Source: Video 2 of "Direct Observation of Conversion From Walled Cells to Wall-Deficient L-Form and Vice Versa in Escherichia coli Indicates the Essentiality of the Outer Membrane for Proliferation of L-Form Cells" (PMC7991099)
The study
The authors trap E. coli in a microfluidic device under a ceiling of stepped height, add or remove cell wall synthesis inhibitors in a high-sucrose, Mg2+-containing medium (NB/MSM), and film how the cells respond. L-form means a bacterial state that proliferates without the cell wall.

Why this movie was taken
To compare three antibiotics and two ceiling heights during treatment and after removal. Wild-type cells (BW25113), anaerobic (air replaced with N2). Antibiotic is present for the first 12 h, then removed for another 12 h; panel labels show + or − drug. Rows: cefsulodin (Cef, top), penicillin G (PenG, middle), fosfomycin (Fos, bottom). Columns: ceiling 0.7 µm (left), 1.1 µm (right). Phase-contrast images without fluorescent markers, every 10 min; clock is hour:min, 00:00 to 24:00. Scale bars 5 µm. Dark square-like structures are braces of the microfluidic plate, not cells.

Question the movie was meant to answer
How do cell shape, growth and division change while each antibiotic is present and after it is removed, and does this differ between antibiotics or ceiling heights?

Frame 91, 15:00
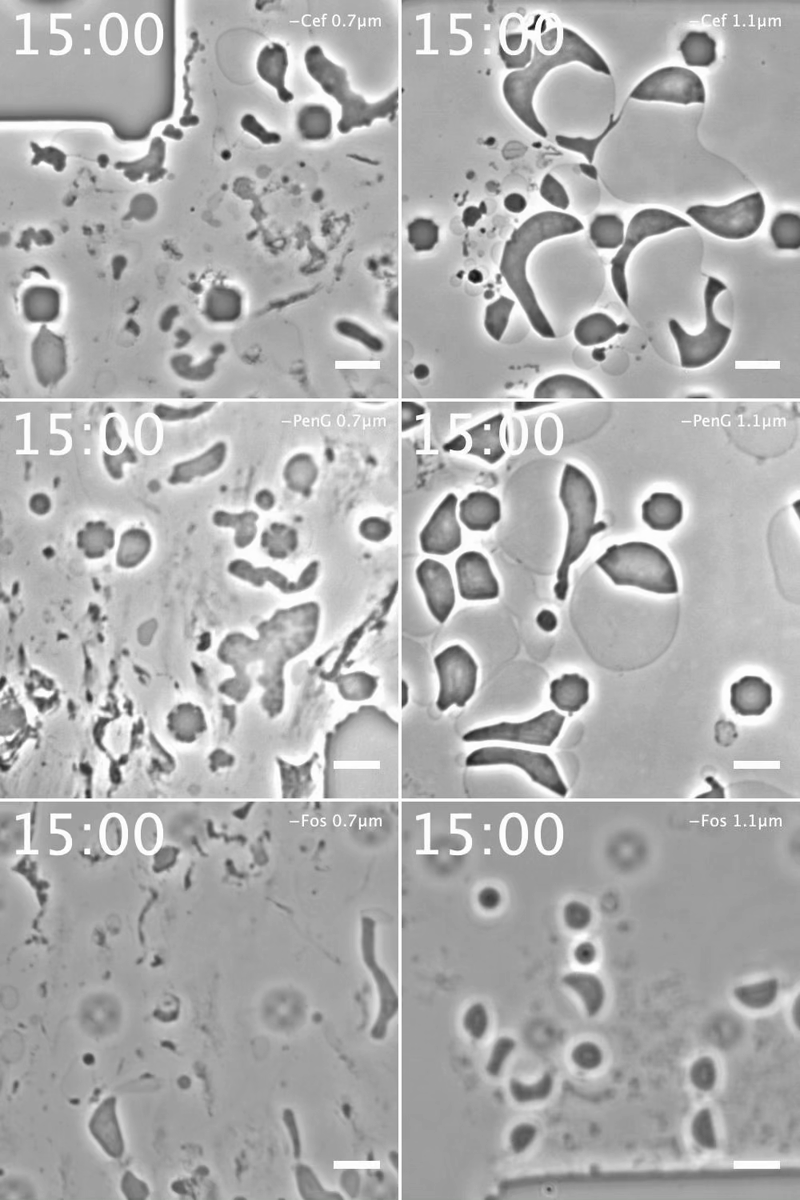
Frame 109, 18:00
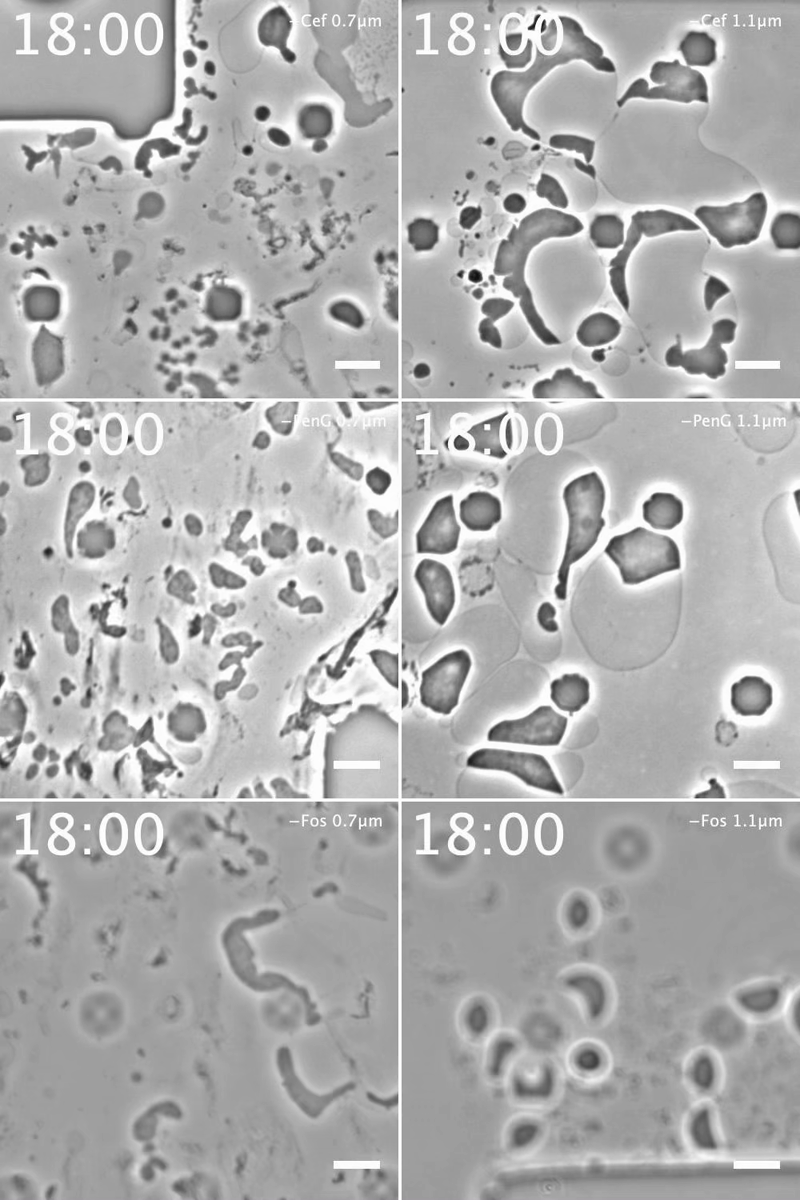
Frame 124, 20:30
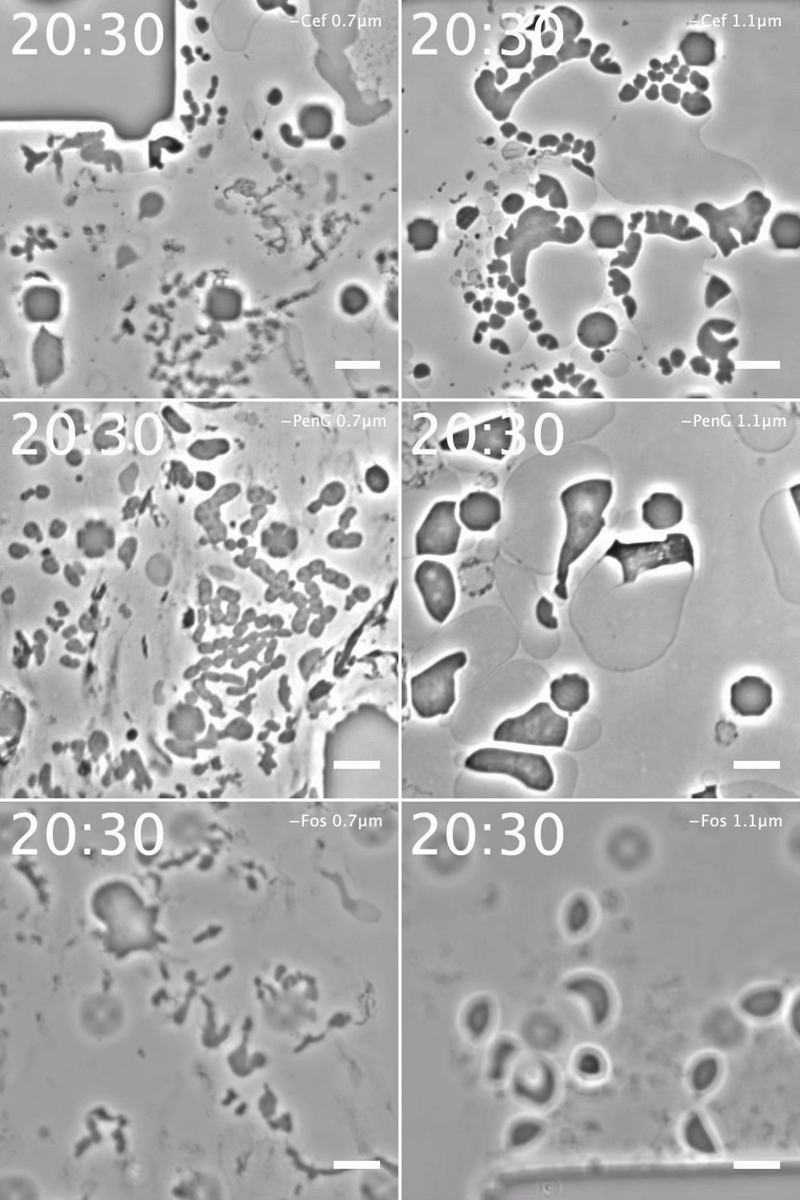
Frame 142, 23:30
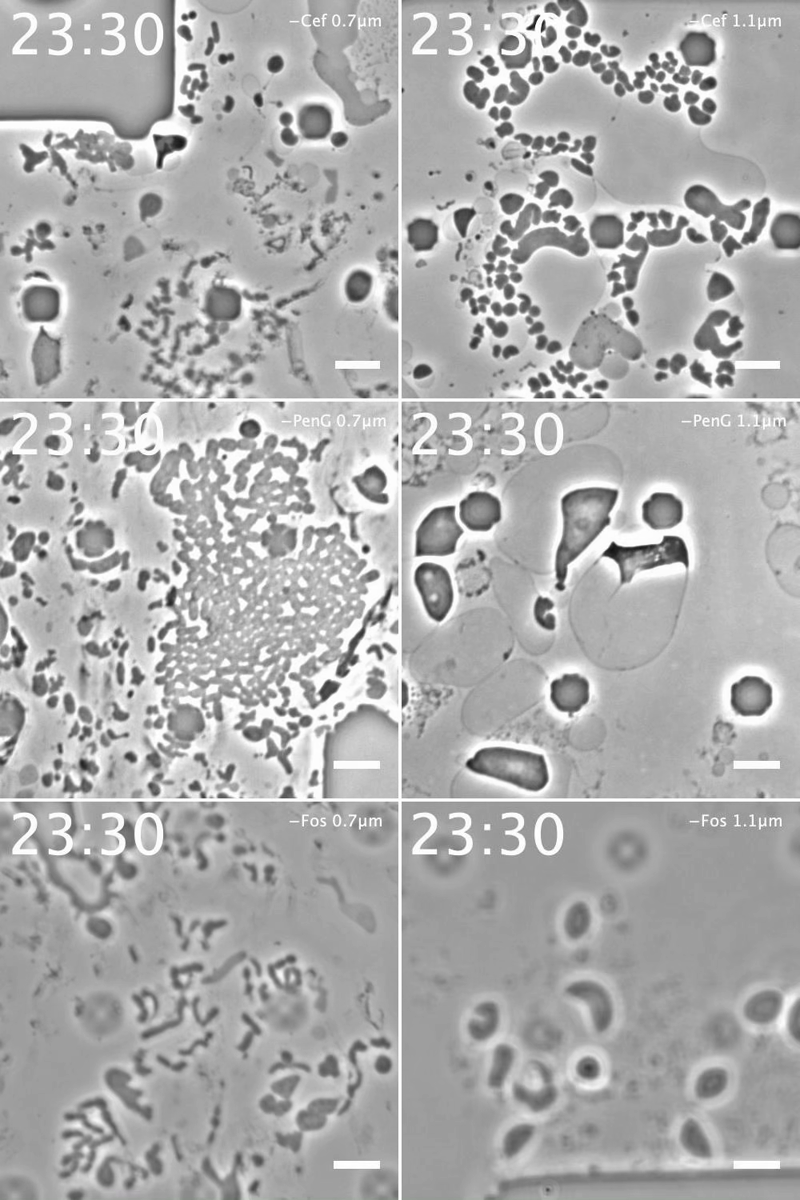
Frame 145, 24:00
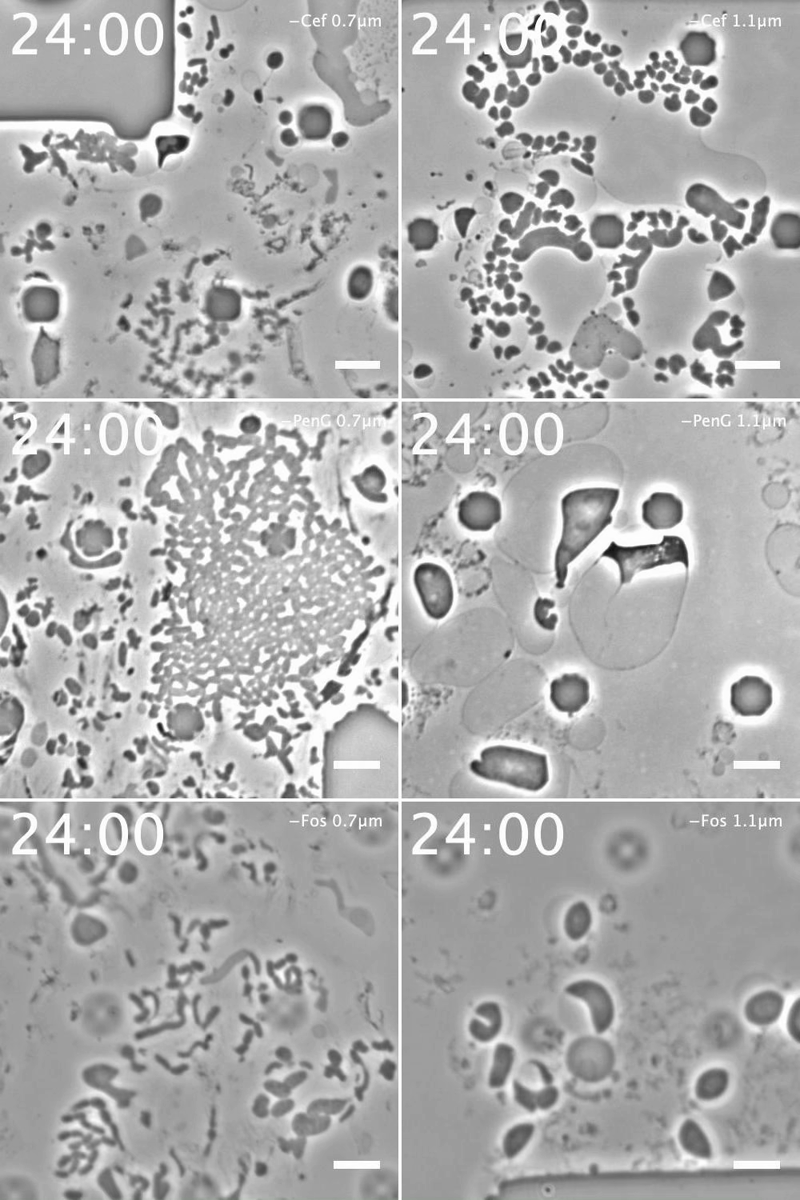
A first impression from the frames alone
Division during recovery may start on the convex edge and spare the edge facing the sac. Seen: the left crescent gains beads mainly along its outer edge by 20:30-21:50, while a smooth arc facing the pale space persists near the brace to the end. The asymmetry was judged by eye. Known: in E. coli, PBP1A and PBP1B are activated by outer-membrane lipoproteins, LpoA and LpoB, which must reach across the periplasm. Inference: if the sac is expanded periplasm, these activators and other envelope-spanning links could not reach the sac-facing inner membrane, so wall and septa would recover only where the membranes lie close together.

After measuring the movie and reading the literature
Recovering bacteria divide away from their swollen sac
In one movie panel, wall-less E. coli with a huge fluid sac on one side had more division clefts on the side where the outer membrane hugs the cell than on the side facing the sac in all nine pieces followed; why is untested.

Untested first: no label shows wall, FtsZ or outer membrane during recovery, and no sac-free control was measured. What follows establishes where clefts lie, not why.

After cefsulodin is removed, E. coli under a 1.1 µm ceiling sit as dark crescents beside a large pale sac inside an outer membrane; the source paper reads such sacs as enlarged periplasm. The cytoplasm then breaks into small ovals. The first reader suspected that the cuts start on the convex edge and spare the edge facing the sac.

The pixels support this for one panel. In the left crescent, clefts enter from the outer edge around 17:00 and release beads, while a smooth sac-facing strip persists to 24:00. In frames 99-112 there were 8.9 sharp concavities per 100 µm on outer-membrane-side edges against 2.1 on sac-facing edges; in frames 113-124, 17.1 against 4.7. All nine tracked pieces showed the bias, but they come from few founder cells. The bias also holds in all five coarse-curvature bins.

Several measurements temper it. An excess of 3.6 against 0.6 precedes recovery, so the ratio does not grow, only the difference. By first notch, seven pieces were outer-side first, but two of those calls look like artefacts; one piece tied and one was sac-first. Eight of nine had some sac-edge notches. Sparing is a delay, not a ban.

Two mutants after penicillin G look alike by eye: two lppΔK58 cells and one Δpal cell were first cut away from the sac, with two more lppΔK58 cells ambiguous. A large Δpal crescent divided on neither edge, and WT penicillin G cells at this height do not divide, so close membranes are not sufficient.

My preferred inference, about 45%, is that clefts start where a wall persists or can be rebuilt. Lpo reach is physically reasonable, LpoB being about 145 Å long, but untested. Against it, later clefts start at fluid gaps between daughters, and in V. cholerae PBP1a gathers beside the excess periplasm. Sac pressure keeping that edge smooth remains a serious rival, the more so because the bias predates recovery.

The source paper reports cytoplasmic division inside an intact outer membrane and proposes that inner membrane and wall can divide independently of it; Fig 2A shows the beads, without mention of edge bias in the text read. The nearest opened precedent is V. cholerae, where spheroplasts failing to engulf excess periplasm make rods on the opposite side. What remains new is the counted cleft bias in E. coli, in one panel: a new case of a known kind.

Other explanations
1. Lpo reach as proposed: about 10-15%, untested. For: LpoB is about 145 Å long and OM-anchored; cefsulodin targets PBP1A/1B. Against: in V. cholerae spheroplasts PBP1a-sfGFP concentrates on the side of the periplasmic crescent; clefts also start from daughter-daughter gaps. 
2. Mechanics: sac pressure or tension keeps that edge smooth whatever the wall enzymes do: about 25%. For: sac edges are smooth arcs in several drugs and phases, and the bias is already present before drug removal. Against: notches can form there later. 
3. Curvature: about 10%. All five bins argue against it, but the sac-free control was not run and curvature was not fixed before notching. 
4. Image or segmentation artefact (halo, bright interiors): explains part of the baseline and two early calls; about 5% as the whole cause, since the clefts are plain by eye. 
5. Original wall inherited on the convex side: a version of the main explanation, not separable without label.

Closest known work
Nearest: PMC10602287 (opened in passages), V. cholerae spheroplast recovery. Same: one-sided periplasmic excess; cells failing to complete engulfment form rods at the opposite side, separated by cytokinesis. Differs: species, inducer, outgrowing rods rather than clefts along an edge, no edge counts; PBP1a gathers on the excess side. Another passage calls the bulge 'juxtaposed' to the excess. Left as new: the counted bias of cleft position along the edge, in E. coli after cefsulodin, in one panel. 
PMC11589767 (opened in passages): same group; septal wall synthesis at constrictions in E. coli L-forms; no sac-facing comparison found by keyword. 
PMC9593243 (opened in passages): LpoB anchoring and reach. 
PMC3060616, PMC4458516 (openings only): Lpo control of PBP1; septal wall and OM constriction. 
Billings et al. 2014 and Joseleau-Petit et al. 2007 not opened.

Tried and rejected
First segmentation counted bright cell centres as notches and one sac outline crossed a fragment; corrected before the figures given, though some bright interiors remain. A check stopped on a script error after printing the pooled and curvature tables; per-piece numbers are from a check. A sign test was dropped because the pieces share founders. ΔompA set aside (large moving cells, edge type unclear). A scalloped Δpal cell not counted: arcs look like many small sacs. In lppΔK58, two cells were ambiguous: one split right across a thin crescent, one was cut from a gap made by an earlier division and the cleft reached the sac.

